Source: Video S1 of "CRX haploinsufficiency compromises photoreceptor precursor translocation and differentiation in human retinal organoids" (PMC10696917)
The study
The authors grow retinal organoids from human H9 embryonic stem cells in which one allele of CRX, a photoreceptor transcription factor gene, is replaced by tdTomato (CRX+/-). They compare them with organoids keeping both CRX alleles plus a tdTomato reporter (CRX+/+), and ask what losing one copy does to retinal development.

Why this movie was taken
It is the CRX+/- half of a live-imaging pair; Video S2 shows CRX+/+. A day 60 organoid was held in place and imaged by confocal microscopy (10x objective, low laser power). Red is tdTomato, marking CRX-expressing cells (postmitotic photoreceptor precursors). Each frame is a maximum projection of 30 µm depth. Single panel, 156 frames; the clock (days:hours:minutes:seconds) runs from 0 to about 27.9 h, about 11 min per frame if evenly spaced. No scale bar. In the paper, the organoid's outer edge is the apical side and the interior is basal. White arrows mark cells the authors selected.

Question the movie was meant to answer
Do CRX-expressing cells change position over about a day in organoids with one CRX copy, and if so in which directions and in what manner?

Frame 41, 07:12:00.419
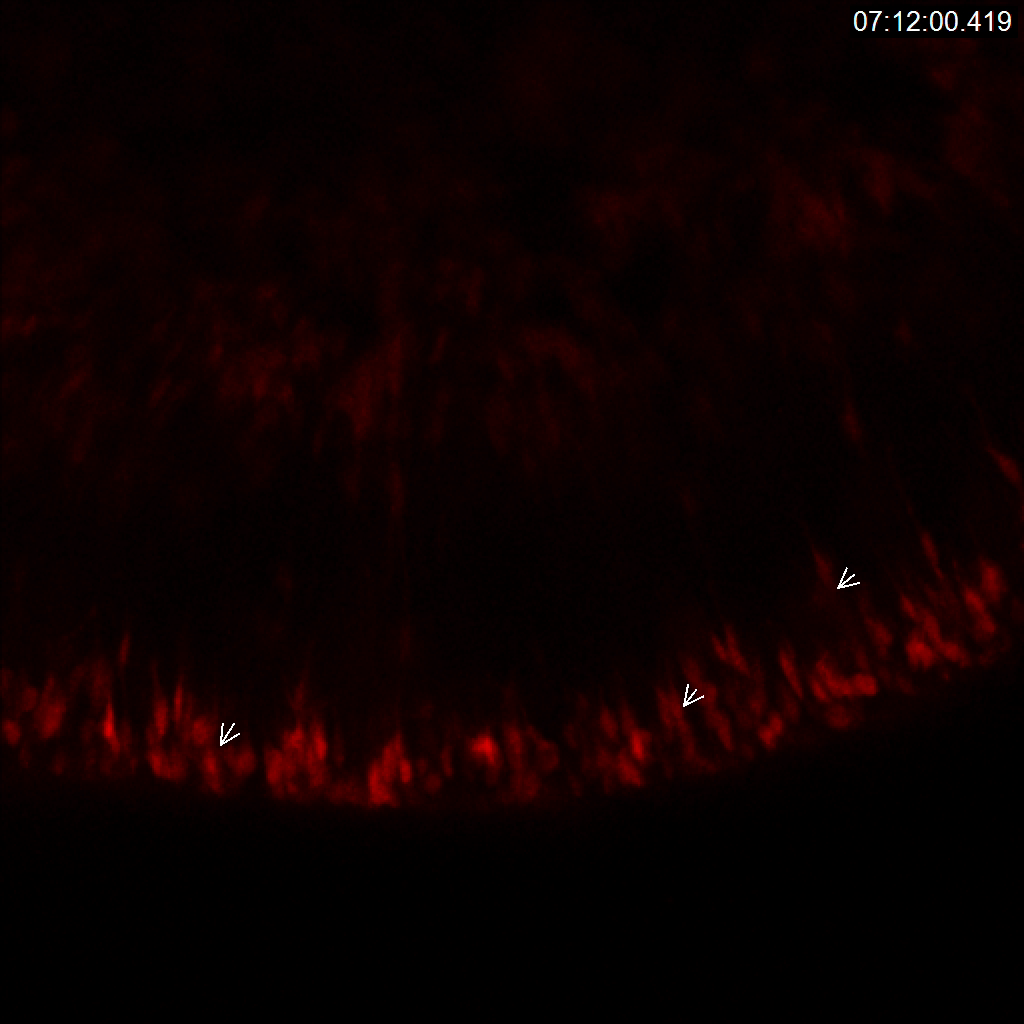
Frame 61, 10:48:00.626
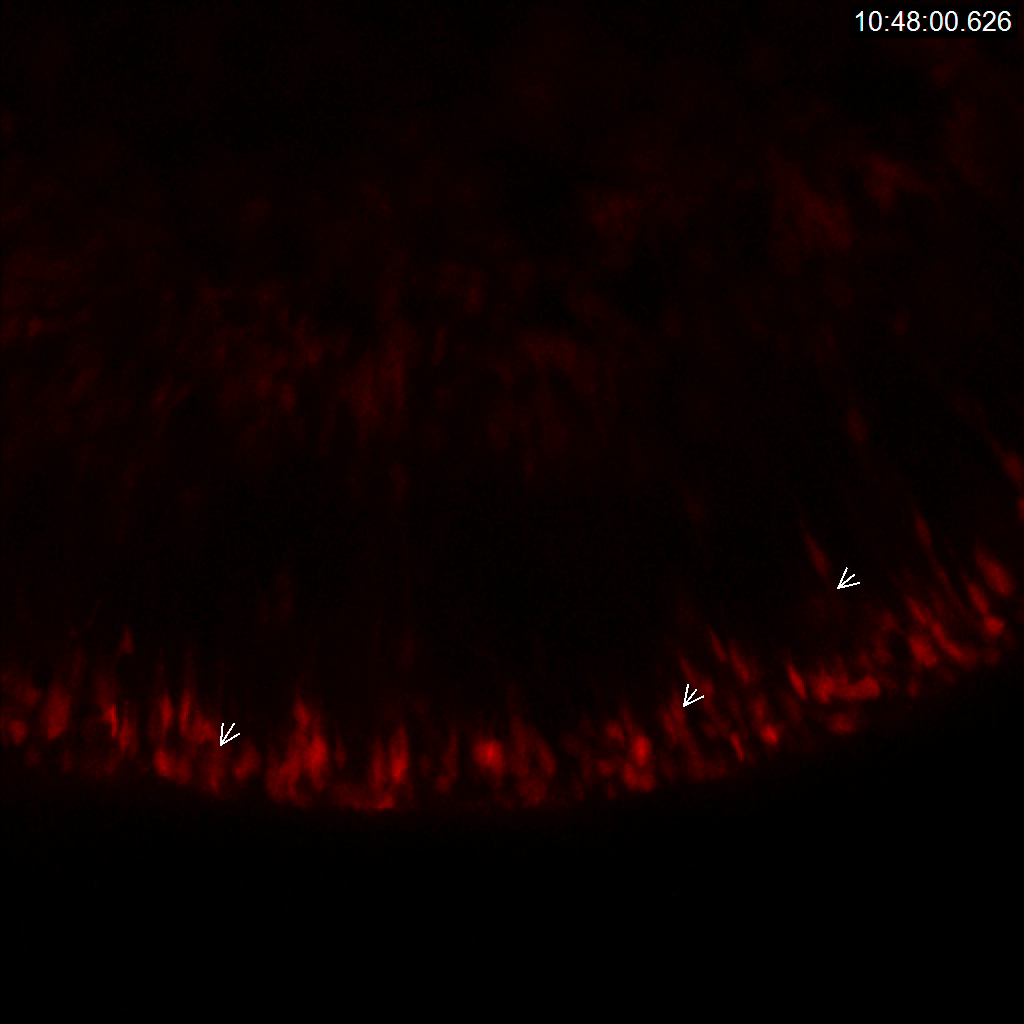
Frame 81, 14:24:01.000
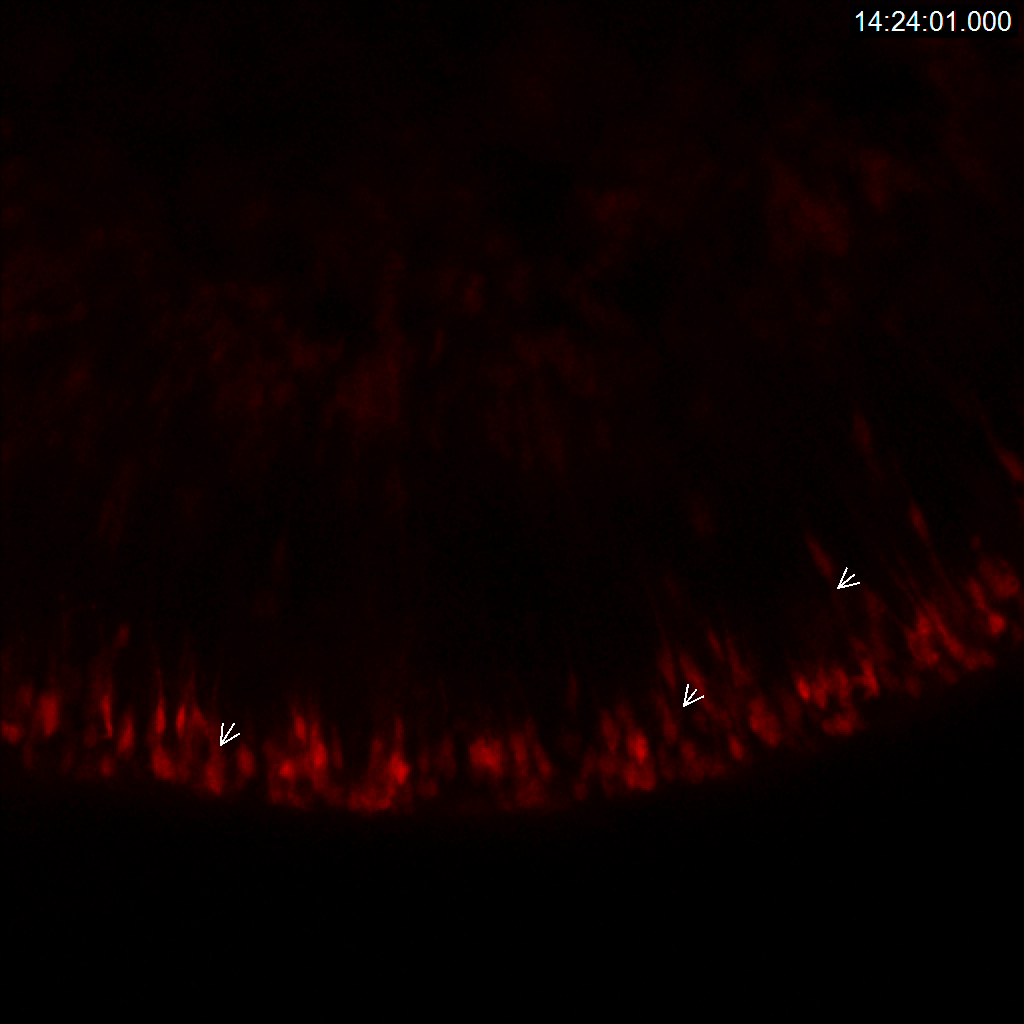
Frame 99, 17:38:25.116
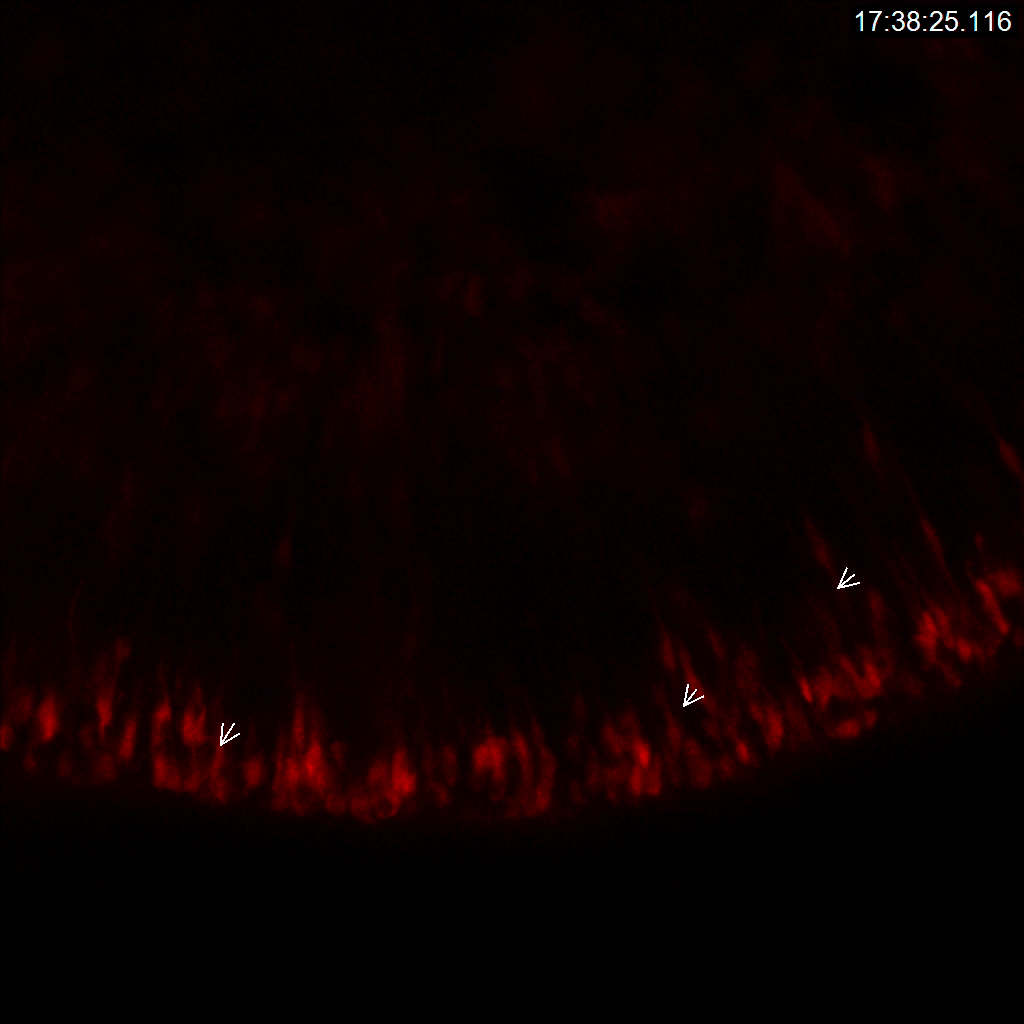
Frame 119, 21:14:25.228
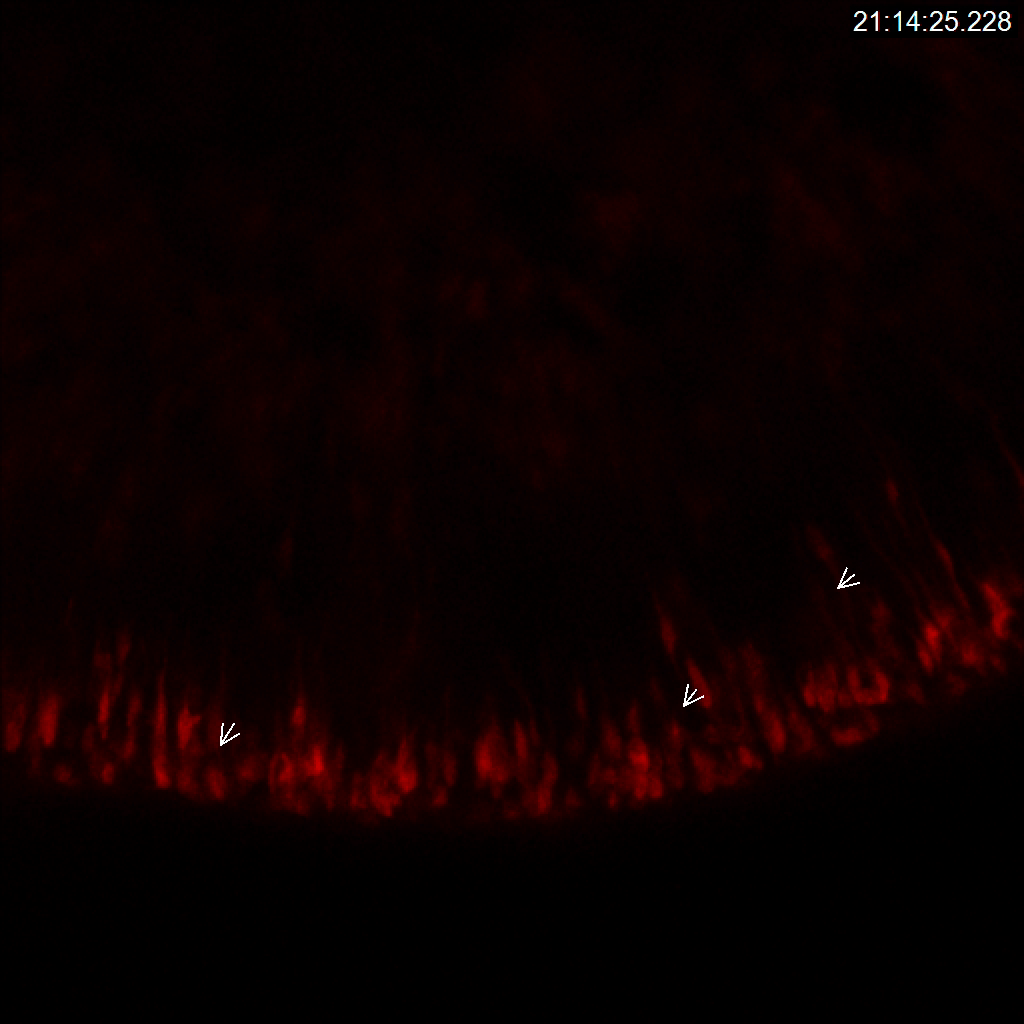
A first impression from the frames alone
Fast basal soma step behind a process that is already extended. Frames: a thin basal process is visible first; a soma at the arrow then slides up behind it by more than one soma length over about 1.5-2 h, and rests with the process still extended. Established: in mouse photoreceptors, fast nuclear moves are apical and dynein-dependent, and basal return is slower and probably passive (PMC8356022). Inference: CRX+/- human precursors may also translocate basally by active traction along a leading process. Identity with the arrowed cell is probable, not certain, because neighbours overlap in projection.

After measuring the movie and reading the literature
One human photoreceptor precursor jumps inward along its process
In a lab-grown human retina with one CRX copy, one young photoreceptor (one clear case in two movies) moves inward by about one to two cell-body lengths in about an hour and a half while its visible neighbours move far less, then slows sharply; what drives the move cannot be told from this movie.

What is untested comes first: no motor was blocked, no z-stack is available and most neighbours are unlabelled, so the cause of this movement cannot be decided. The count is one clear event, in one of two movies.

A young photoreceptor normally settles near the outer, apical edge, so a cell body moving inward deserves care. The first reader saw one at the middle arrow, and it is there. The inner edge of the soma advances 44 px between frames 74 and 82 (86 min). A template tracker gives a smaller 26 px. Either way it is about one to two soma lengths. Signal drains from the arrow region as it appears further in, with a nearly constant sum, which argues for one cell. Twenty neighbouring patches moved -7.5 to +9.2 px, median -1.2, and drift was small, so tissue flow does not explain it.

Several measurements weaken the case. Summed signal dips at frame 72, peak contrast nearly halves by frame 82, the edge shifts apically just before the step, and one tracker match is poor. Two somata overlap before frame 74, so earlier identity is probable at best. The leading process is unmistakable only from 75-76, when the soma has already begun to move. And the cell does not rest: it slows about tenfold, then moves inward again over 112-140.

With no scale bar, size comes from comparing edge curvature with Fig S1: about 0.17-0.29 µm/min. Mouse rods showed rapid moves (above 0.3 µm/min) only apically, with slower basal return judged likely passive. This one cell is quicker than the mouse basal criterion but below the rapid class on average. Labelled neighbours did not move apically by a matching amount, which leans toward force in the cell; invisible neighbours could still have pushed it. Process extension followed by contraction at the rear, known in other neurons, would look the same.

The authors already report pause-motion, elongated cells, show a basal-moving cell in Fig 5B and count more of them in CRX+/-. What I did not find there is burst speed or the order of process and soma. My population tracking gave no excess of fast basal moves (22 basal, 21 apical of 435), though it failed to list the known step, as did a second scan. So neither a class of events nor a genotype difference is supported, and absence in the CRX+/+ movie means little.

Verdict: a genuine single example of a behaviour the paper already describes, now with a rough speed. Mechanism open.

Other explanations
1) Passive displacement by neighbours, the mouse explanation for basal return (PMC8356022). Against: labelled neighbours moved -7.5 to +9.2 px against 26-44 px here. For: progenitors are unlabelled and invisible, and two patches nearby also moved ~9 px basally. About 30%.
2) Two different cells leaving and entering the 30 µm slab. Against: summed signal nearly conserved over 74-82 and intermediate positions. For: overlapping somata at 66-74, the dip at frame 72, the apical edge shift over 62-72, falling peak contrast, NCC 0.66 at frame 76. About 15%.
3) Drift, focus or display artefact as the whole cause: drift about 0-2 px and neighbours nearly still. Under 3%.
4) The cell is a CRX-lineage cell with another fate heading inward: this cell's fate is untested.
5) A CRX-dosage effect: untestable with 1 cell in 1 organoid per genotype.

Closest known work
Nearest opened: PMC10696917 (the source). Same: basal, elongated, pause-motion movement, with an example cell in Fig 5B. Left as new: a burst speed for 1 cell, still neighbours, and a process ahead of the soma.
PMC8356022 (opened, passages): mouse rods; rapid apical moves 0.3-1.2 µm/min lasting about 1 h, persistent basal movement set at 15 µm per 2 h, 'no evidence of an equivalent subgroup' in the basal direction, basal moves judged likely passive. Here 0.17-0.29 µm/min on an inferred scale: faster than that basal criterion (0.125 µm/min) but below the rapid threshold on average. Differs in species, stage, genotype, n=1.
PMC11790904 (opened, passages): olfactory interneurons; process extension raises membrane tension and triggers rear actomyosin and somal translocation. Same two-step form, different neuron.
PMC4529032 and PMC2791877 (not opened, abstracts only): bipolar migration of zebrafish retinal inhibitory neurons; actomyosin in zebrafish progenitor nuclear migration.
Memory lead only, not found in searches 27, 28, 32, 33: zebrafish work on bidirectional photoreceptor migration with an active basal phase. If right, active basal movement is already known.

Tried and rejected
Automatic tracking in both movies with local flow subtraction speaks against a distinct fast basal class: >12 px in 65 min, basal 22 and apical 21 of 435 tracks in CRX+/-; basal 24 and apical 13 of 480 in CRX+/+. At >16 px, basal 3 and apical 3 in CRX+/-, basal 5 and apical 8 in CRX+/+. Among long tracks net movement >10 px was mostly apical (CRX+/-: 3 basal, 13 apical of 60; CRX+/+: 1 basal, 16 apical of 33). It missed the known step, and the top hits inspected showed no clear matching step, so no genotype conclusion is drawn. A radial line scan also missed the known step; its hits inspected were an ambiguous case in a bright cluster and shape change or slow drift in CRX+/+. Rejected: Fig 5B as the same cell (about 16 µm there, about 45 µm net here on the inferred scale). Rejected: back-tracking before frame 74 as identity evidence, because neighbours overlap.

